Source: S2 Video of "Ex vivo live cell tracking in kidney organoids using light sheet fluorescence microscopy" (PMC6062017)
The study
The authors dissociate embryonic day 13.5 mouse kidneys, let the cells re-aggregate into round organoids (spheroids) in small wells under medium, and image them fixed or live by light sheet microscopy.

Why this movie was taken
It is the pilot for long live imaging. A wild-type organoid, cultured for 4 days, was embedded in an agarose-gelatine hydrogel cylinder and kept in medium in the microscope chamber. The only label is rhodamine-conjugated peanut agglutinin (PNA), a lectin the authors use to stain basement membranes; it was added to the medium at low concentration when imaging started. There is one greyscale panel, each frame a maximum intensity projection of a z-stack, so depths are overlaid. Frames were taken every 30 min; no clock is printed, and the exact time span of the 24 frames is unsure. The arrow marks one labelled cell, followed through the series. Scale bar 100 µm.

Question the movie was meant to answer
What happens over time to the PNA signal, to the organoid as a whole, and to the cell marked by the arrow?

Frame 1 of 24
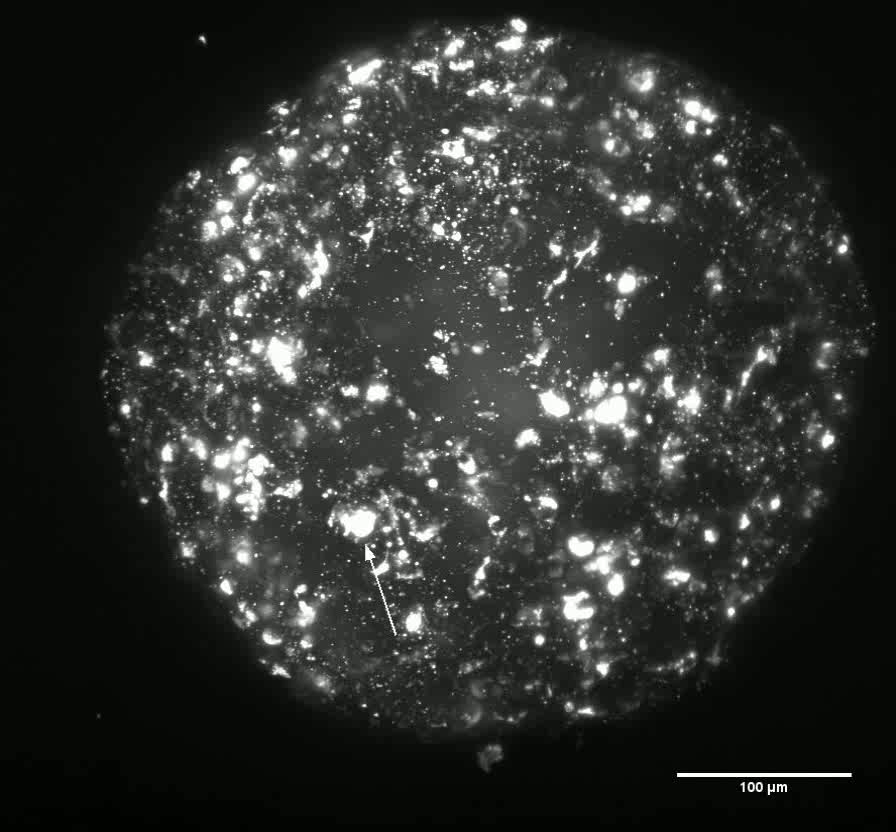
This organoid is a kidney rebuilt from single cells. Embryonic day 13.5 kidneys contain ureteric bud epithelium, nephron progenitors and stroma, with some endothelial cells and macrophages; in other reaggregation work, these cells sort out and the epithelia form tubules again, each wrapped in basement membrane. PNA binds exposed galactose-β1,3-N-acetylgalactosamine on glycoproteins. Added live, it must diffuse in through the hydrogel and tissue, and cells can also bind it on their surfaces and endocytose it. The movie therefore probes whether the lectin keeps reporting matrix or ends up in cells, whether the organoid holds together for hours, and whether one cell can be followed.

After four days in culture the organoid is a compact, rounded aggregate about 400–440 µm across with a mostly smooth edge. PNA does not yet trace continuous tubule outlines: it sits in fine puncta, in rounded bodies of roughly cell size and in a few elongated or branched profiles, perhaps stromal cells or matrix fragments. The puncta could be endocytic vesicles or lectin aggregates, and the brightest bodies could be cells with heavy uptake, phagocytes or dying cells. The arrowed cell is a saturated body about 20 µm wide with a granular fringe; one frame cannot show whether it is moving. Overlaid depths prevent assigning signal to surface or core.

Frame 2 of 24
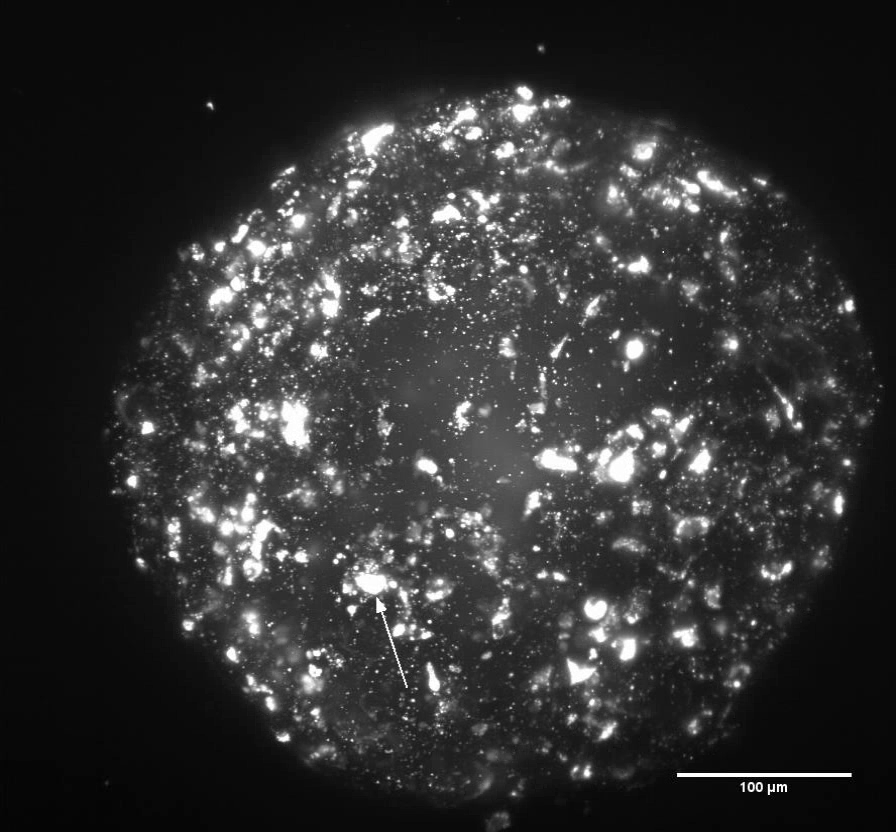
Many of the PNA-bright bodies now behave like living cells that remodel their shape within about 30 minutes. A compact cell below the arrowed one has become a teardrop and shifted roughly 8 µm against its surroundings, a C-shaped body toward the lower right is now angular, and a branched profile above the centre has shortened. This weakens the idea that the elongated profiles are matrix fragments, and suggests that motile cells, perhaps stromal cells or macrophages, carry bound or endocytosed lectin. Passive dead cells are a poorer fit for these examples, though not for every rounded body.

The organoid keeps its size and rounded outline. Its displacement of nearly 40 µm is shared by a particle outside it in the gel, so it is sample drift, not migration. Allowing for that, the arrowed cell moves only about 3 µm, while its bright body becomes a smoother oval with granules still around it. PNA remains punctate and cell-associated, with no continuous basement membranes.

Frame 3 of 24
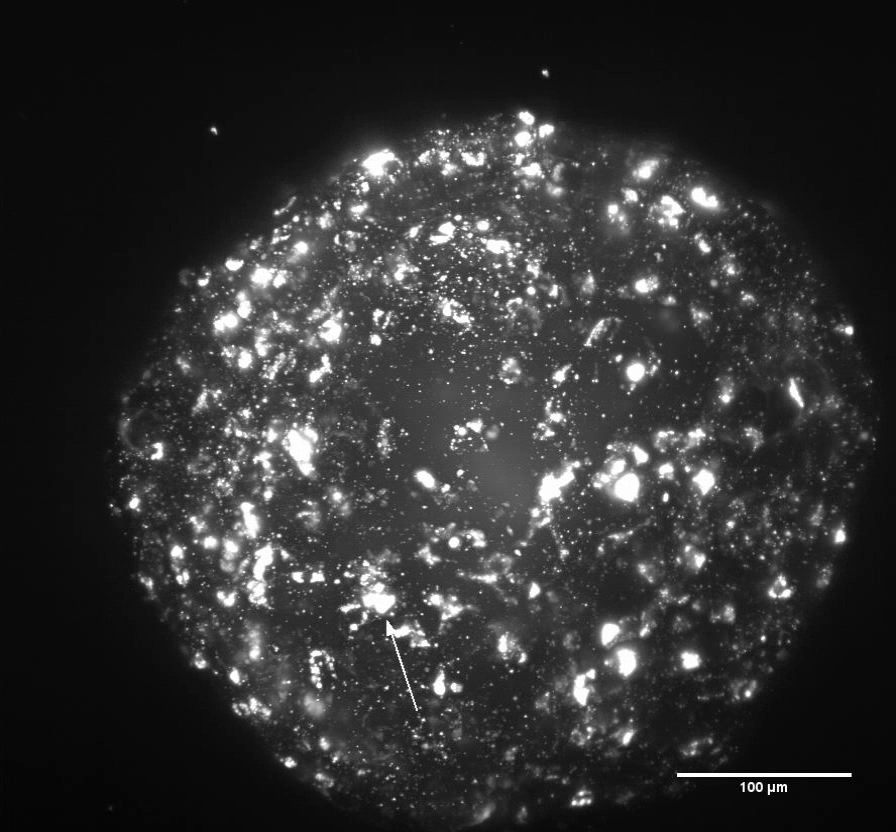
PNA-labelled cells keep remodelling, and several now look more clearly loaded from within. Above the organoid's centre, a compact cluster of puncta opens into an arc about 20 µm wide around an unlabelled space, and a narrow cell nearby becomes rounded with a dim middle. Puncta around an unlabelled, probably nuclear, area favour endocytosed lectin, although surface binding could look similar in a projection. Right of centre, an oval cell becomes oblique with a trailing granular tail, whereas a round, saturated body above it barely changes and could be a quiescent or dying cell.

After subtracting the roughly 14 µm drift shared with particles in the gel, the teardrop cell has advanced about 10 µm, so motility differs between cells. The arrowed cell moves only about 4 µm, and its core is irregular again, so the earlier smoothing was not a lasting trend. The organoid stays round and similar in size, with no continuous basement membranes outlined.

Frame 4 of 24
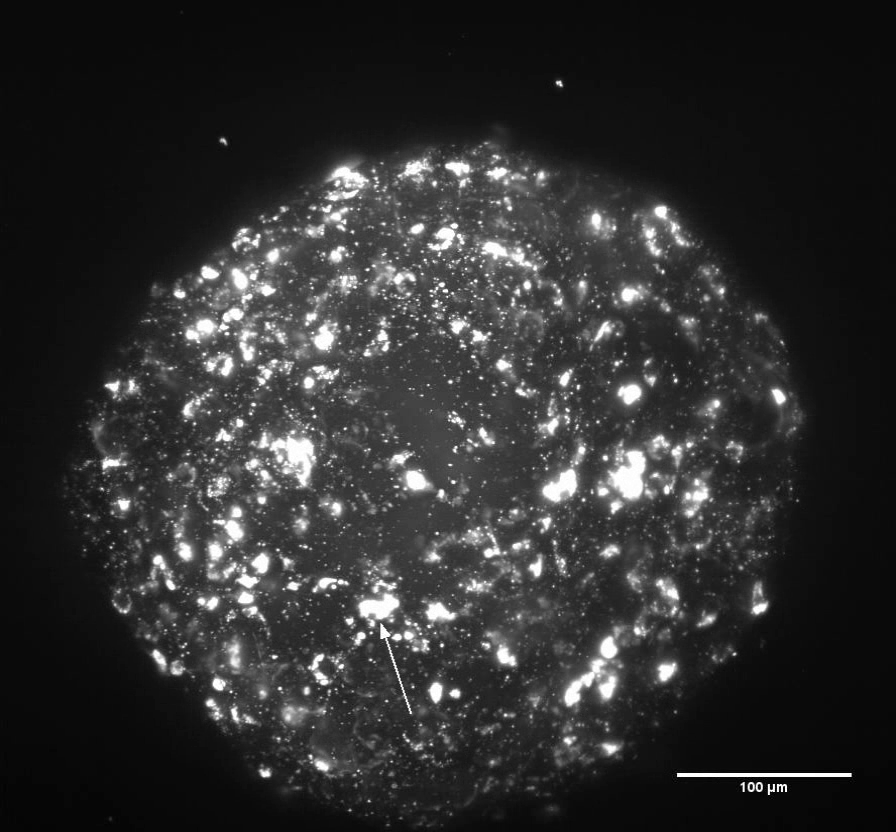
The organoid slides and rolls slightly inside its gel. Cells everywhere move down with the outside particles, by about 6 µm, but their sideways motion grades smoothly from centre to rim: cells over the centre barely move or go slightly right, while those toward the rim on all sides go left by about 10–20 µm. A nearly rigid ball that shifts and turns by about 5° would give this pattern, because its near face moves relative to its equator. Its width falls only about 3% and its edge looks less evenly round, so compaction adds little, if anything.

Against its central neighbours, the arrowed cell moves no more than about 3 µm, but its core broadens into two lobes, which is remodelling or an overlapping cell rather than evidence of division. The oblique cell right of centre has lost its granular tail and is compact, and the round body above it becomes lopsided, weakening the inert-cell reading. Elsewhere, PNA puncta ring dark, cell-sized interiors, consistent with vesicles around nuclei; no continuous basement membranes appear.

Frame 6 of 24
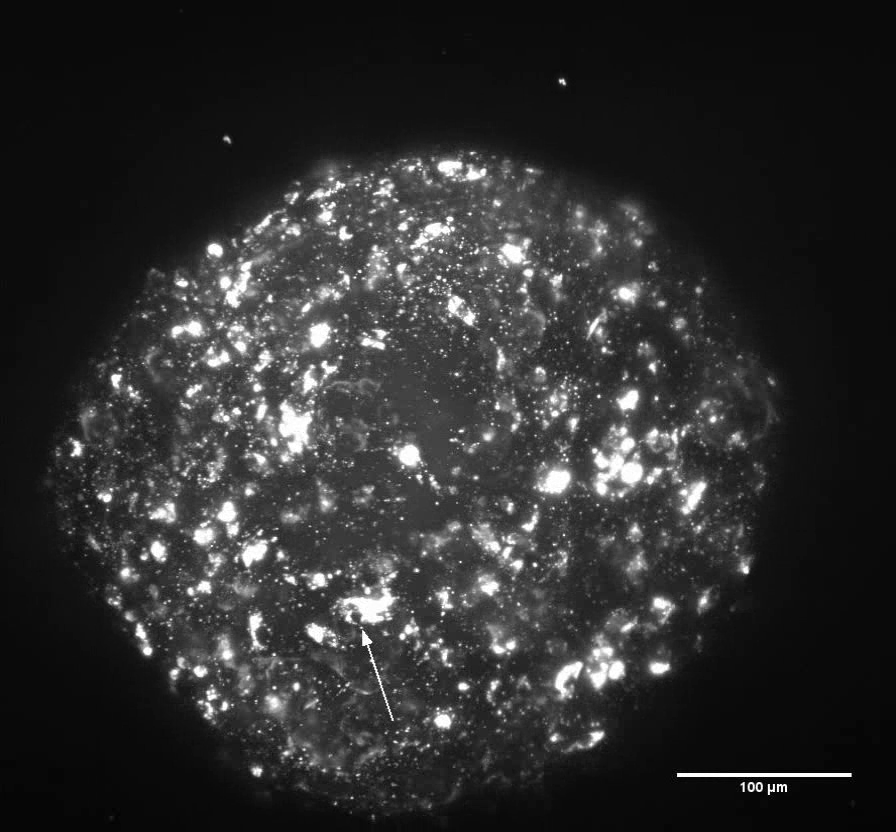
PNA-loaded cells are moving in bursts rather than at a steady pace. Below the arrowed cell, the former teardrop cell appears to move about 17 µm away in the first half hour, then stops and rounds up. A bright cell near the centre does the reverse: it moves little at first, then travels about 16 µm in the second half hour while the puncta around it shift less than about 6 µm, so it crawls past its surroundings instead of being carried. A neighbour of the arrowed cell, ringed with puncta, closes by about 15 µm, brightens into a C around its dark interior, then collapses into a compact body. Such stop-and-go remodelling suits crawling cells, perhaps stromal cells or macrophages. The large clump right of centre resolves into several round bodies, which could be separating cells or dying-cell fragments.

The arrowed cell stays bright but spreads from two lobes into a ragged body about 30 µm wide, without evident division. Its roughly 6 µm leftward shift accompanies a similar or smaller leftward drift of much of the organoid, so residual rolling may carry it. The organoid stays rounded, with little further shrinkage. Faint curved lines near the centre and right rim may be matrix or cell borders, but most PNA remains cell-associated.

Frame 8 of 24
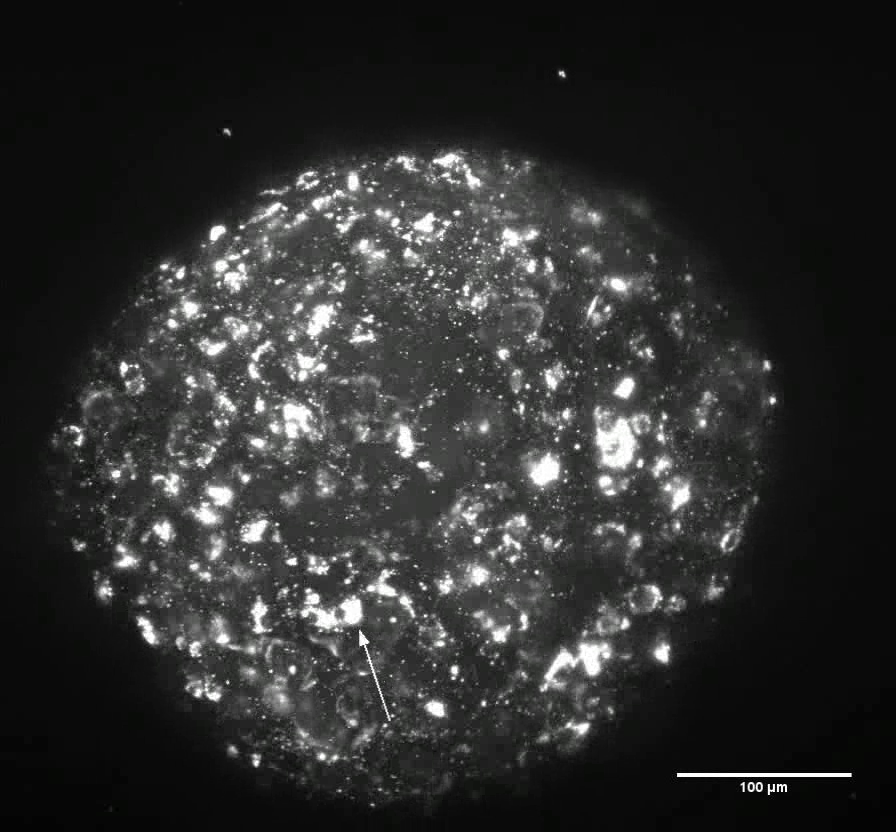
PNA is now marking the edges of more cells or small cell groups, while still collecting in puncta. Rings about 15–20 µm across appear at the lower-right and right margins, and an arc nearly 30 µm wide sharpens above and right of centre. These could be surface glycoproteins, peripheral vesicles or new matrix; none forms a continuous tubule basement membrane.

The arrowed cell's bright core contracts from its spread shape into a body about 12–15 µm wide and shifts roughly 10 µm leftward, to meet a labelled neighbour that has drawn closer. Contact or overlap in depth would look alike, and division is not evident. Near the centre, a round cell's signal becomes a chain of bodies, then a short oblong, suggesting extension and retraction, although a second cell cannot be excluded.

The right-hand clump consolidates around a darker interior, weakening the idea that its bodies were separating; a phagocyte holding cargo is one possibility. The organoid stays rounded and similar in size.

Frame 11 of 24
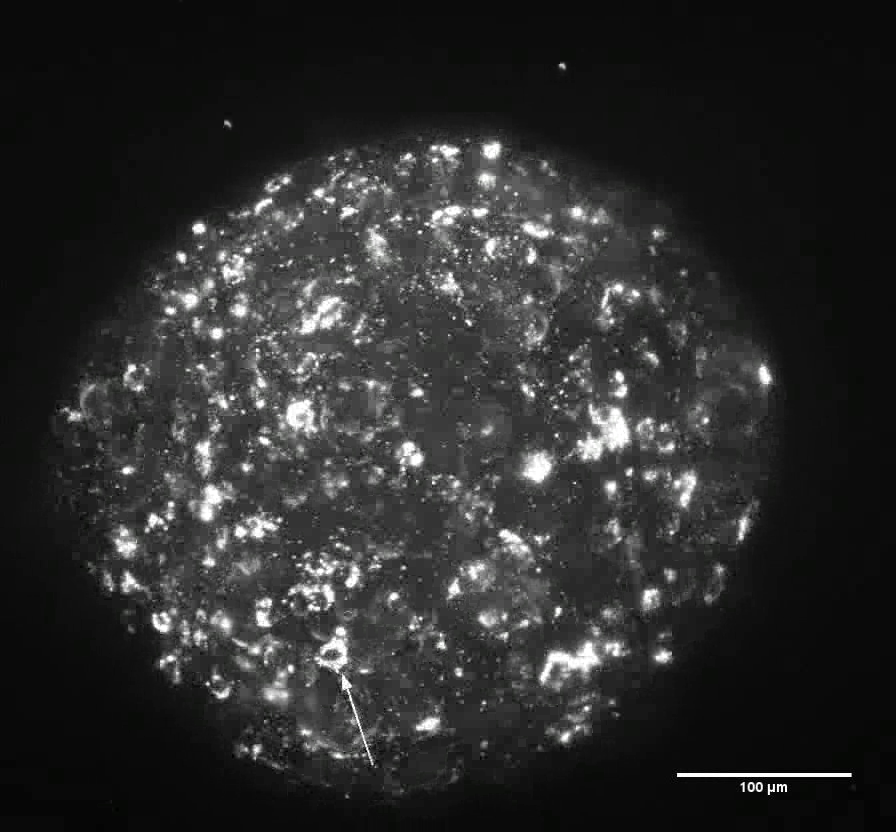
The arrowed cell has switched from remodelling in place to travelling. Over about 90 minutes it moves roughly 25–30 µm toward the organoid's lower edge, against central neighbours and gel particles alike, so drift cannot explain the shift, although some rolling could contribute. It leaves its labelled neighbours behind, making the earlier meeting a passing contact or overlap in depth. Midway its bright body puts out a granular fringe on the side facing its travel; it then opens into a ring about 16 µm wide around a dark interior, with a small body behind. PNA-filled vesicles around a nucleus, in a crawling stromal cell or macrophage, would fit, but surface label could look similar.

Another PNA-bright cell left of centre also becomes a ring. The right-hand clump separates into round bodies and partly regroups, so its earlier consolidation was temporary. At the lower right, separate bodies join into a hooked band about 45 µm long, probably stretched or touching cells. The organoid remains rounded, without continuous tubule basement membranes.

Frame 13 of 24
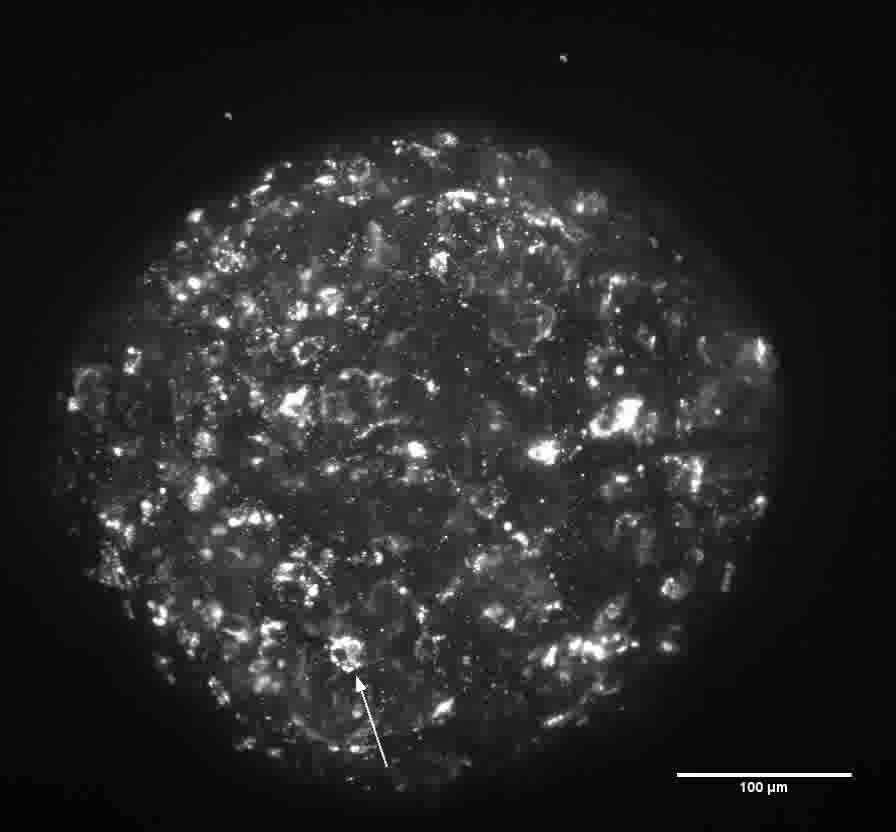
The arrowed cell slows almost to a stop after its run. It moves only about 8 µm relative to gel particles and central neighbours, mostly in the first half hour, so its motility still comes in bursts. Its PNA ring first rounds out to about 18 µm, and the small body behind it is no longer separate. The ring then becomes beaded, with granules reaching into the dark interior. This favours vesicles around a nucleus over an even surface coat, and division is not evident.

Other labelled cells also reorganise: the ring left of centre breaks up into an angular body, and the right-hand clump becomes a thick rim around a dark space. The hooked band resolves into a row of bodies, so it was probably touching cells rather than one stretched cell.

Fainter curved outlines about 35–40 µm across, left of centre and at upper right, become clearer. They could be multicellular profiles edged by basement membrane, or cell surfaces overlaid in depth; none is a continuous tubule. The organoid keeps its size and shape.

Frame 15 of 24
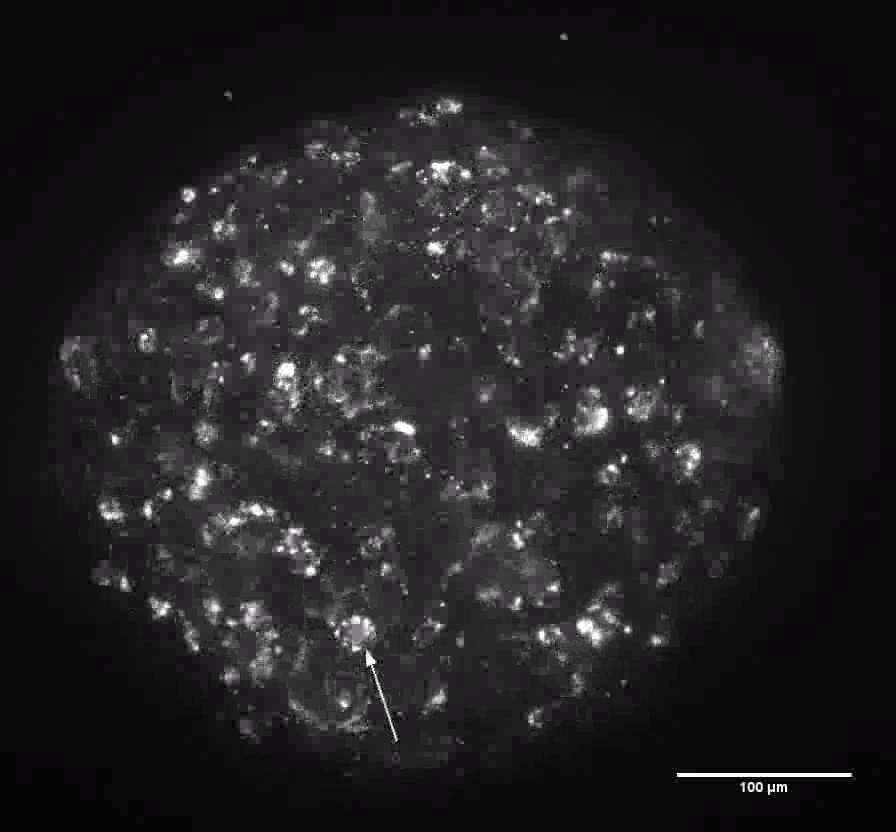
The arrowed cell stays in its slow phase, remodelling more than travelling. It shifts about 7 µm sideways relative to gel particles while a central body drifts about 6 µm the opposite way, and in the second half hour the organoid rolls by a few degrees, cells over its centre and upper half rising faster than the gel while those near the lower rim lag. Much of the arrowed cell's shift could therefore be passive. Its beaded ring partly fills within half an hour, then becomes a round body about 18 µm wide with bright granules around a dimmer, still-labelled centre. PNA-loaded vesicles redistributing around or over a nucleus would fit; division is not evident.

Other cells keep changing shape. The right-hand clump loses its dark space and contracts into a cup-shaped body beside a granular neighbour, which could have separated from it or come from another depth. The bright cell left of the clump becomes a crescent.

The curved outline at upper right fades, weakening the case for a stable basement membrane, whereas those left of centre and near the lower edge persist. Distinct bright puncta fall by about 40% in this hour, but a particle in the gel, outside any cell, also dims by nearly 30%. Bleaching or weaker excitation therefore shares in the loss, and PNA clearance by cells cannot be concluded. The organoid stays rounded and similar in size.

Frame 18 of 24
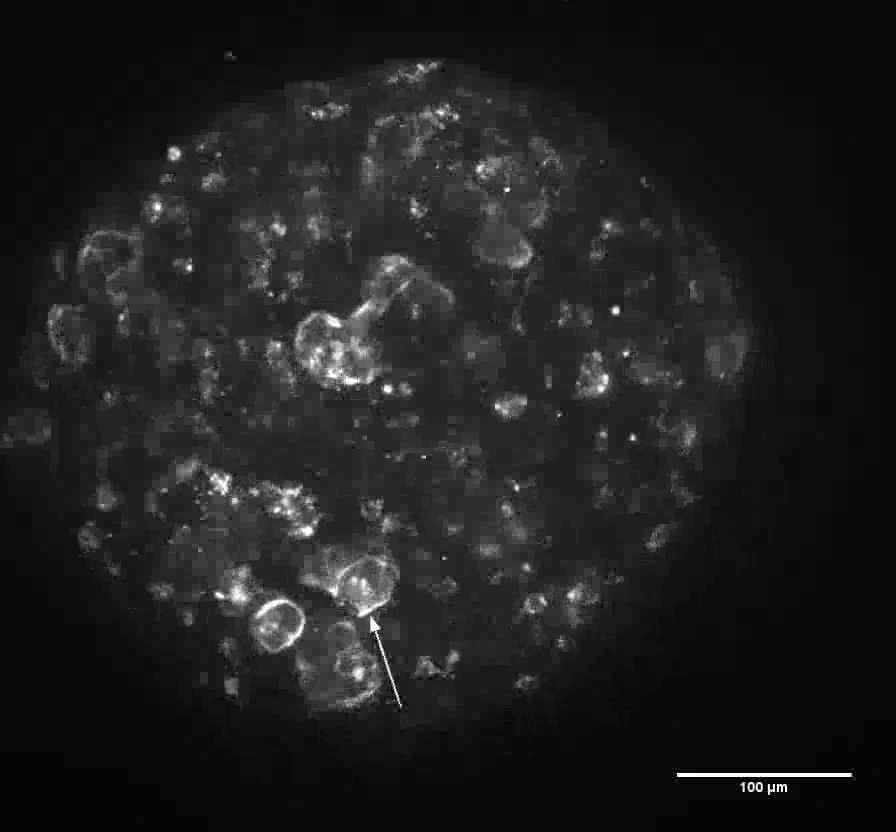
PNA now traces smooth boundaries around structures larger than ordinary single cells. The outlines appear within the first half hour and strengthen in the second; the last two frames barely differ. Bright puncta thin by about a third, but this continues a decline already under way, and a gel particle dims by about a quarter, so bleaching or weaker excitation contributes. The outlines left of centre and near the lower edge persist as bodies nearly 50 µm across, the first now joined by a narrow neck to a hooked profile. Their persistence favours basement membrane or epithelial surface around small multicellular structures. So do similar PNA rings, up to about a tenth of the organoid's width, in a companion organoid, where they last for hours; live rhodamine-PNA is used to outline structures in reaggregated kidneys (PMC4357899). Cells swelling as their membranes fail could still explain the sudden rings; rolling is a weaker explanation, because it amounts to only a few degrees.

The arrowed cell's granules stay within about 2 µm of their place in the gel, and a sharp outline about 35 µm across surrounds them. The cell may have ballooned, perhaps from damage, or may overlie or lie within a newly labelled structure; division is not evident. A neighbouring 30 µm ring shows the same ambiguity. Motility is low after the first hour, while the organoid stays broadly rounded.

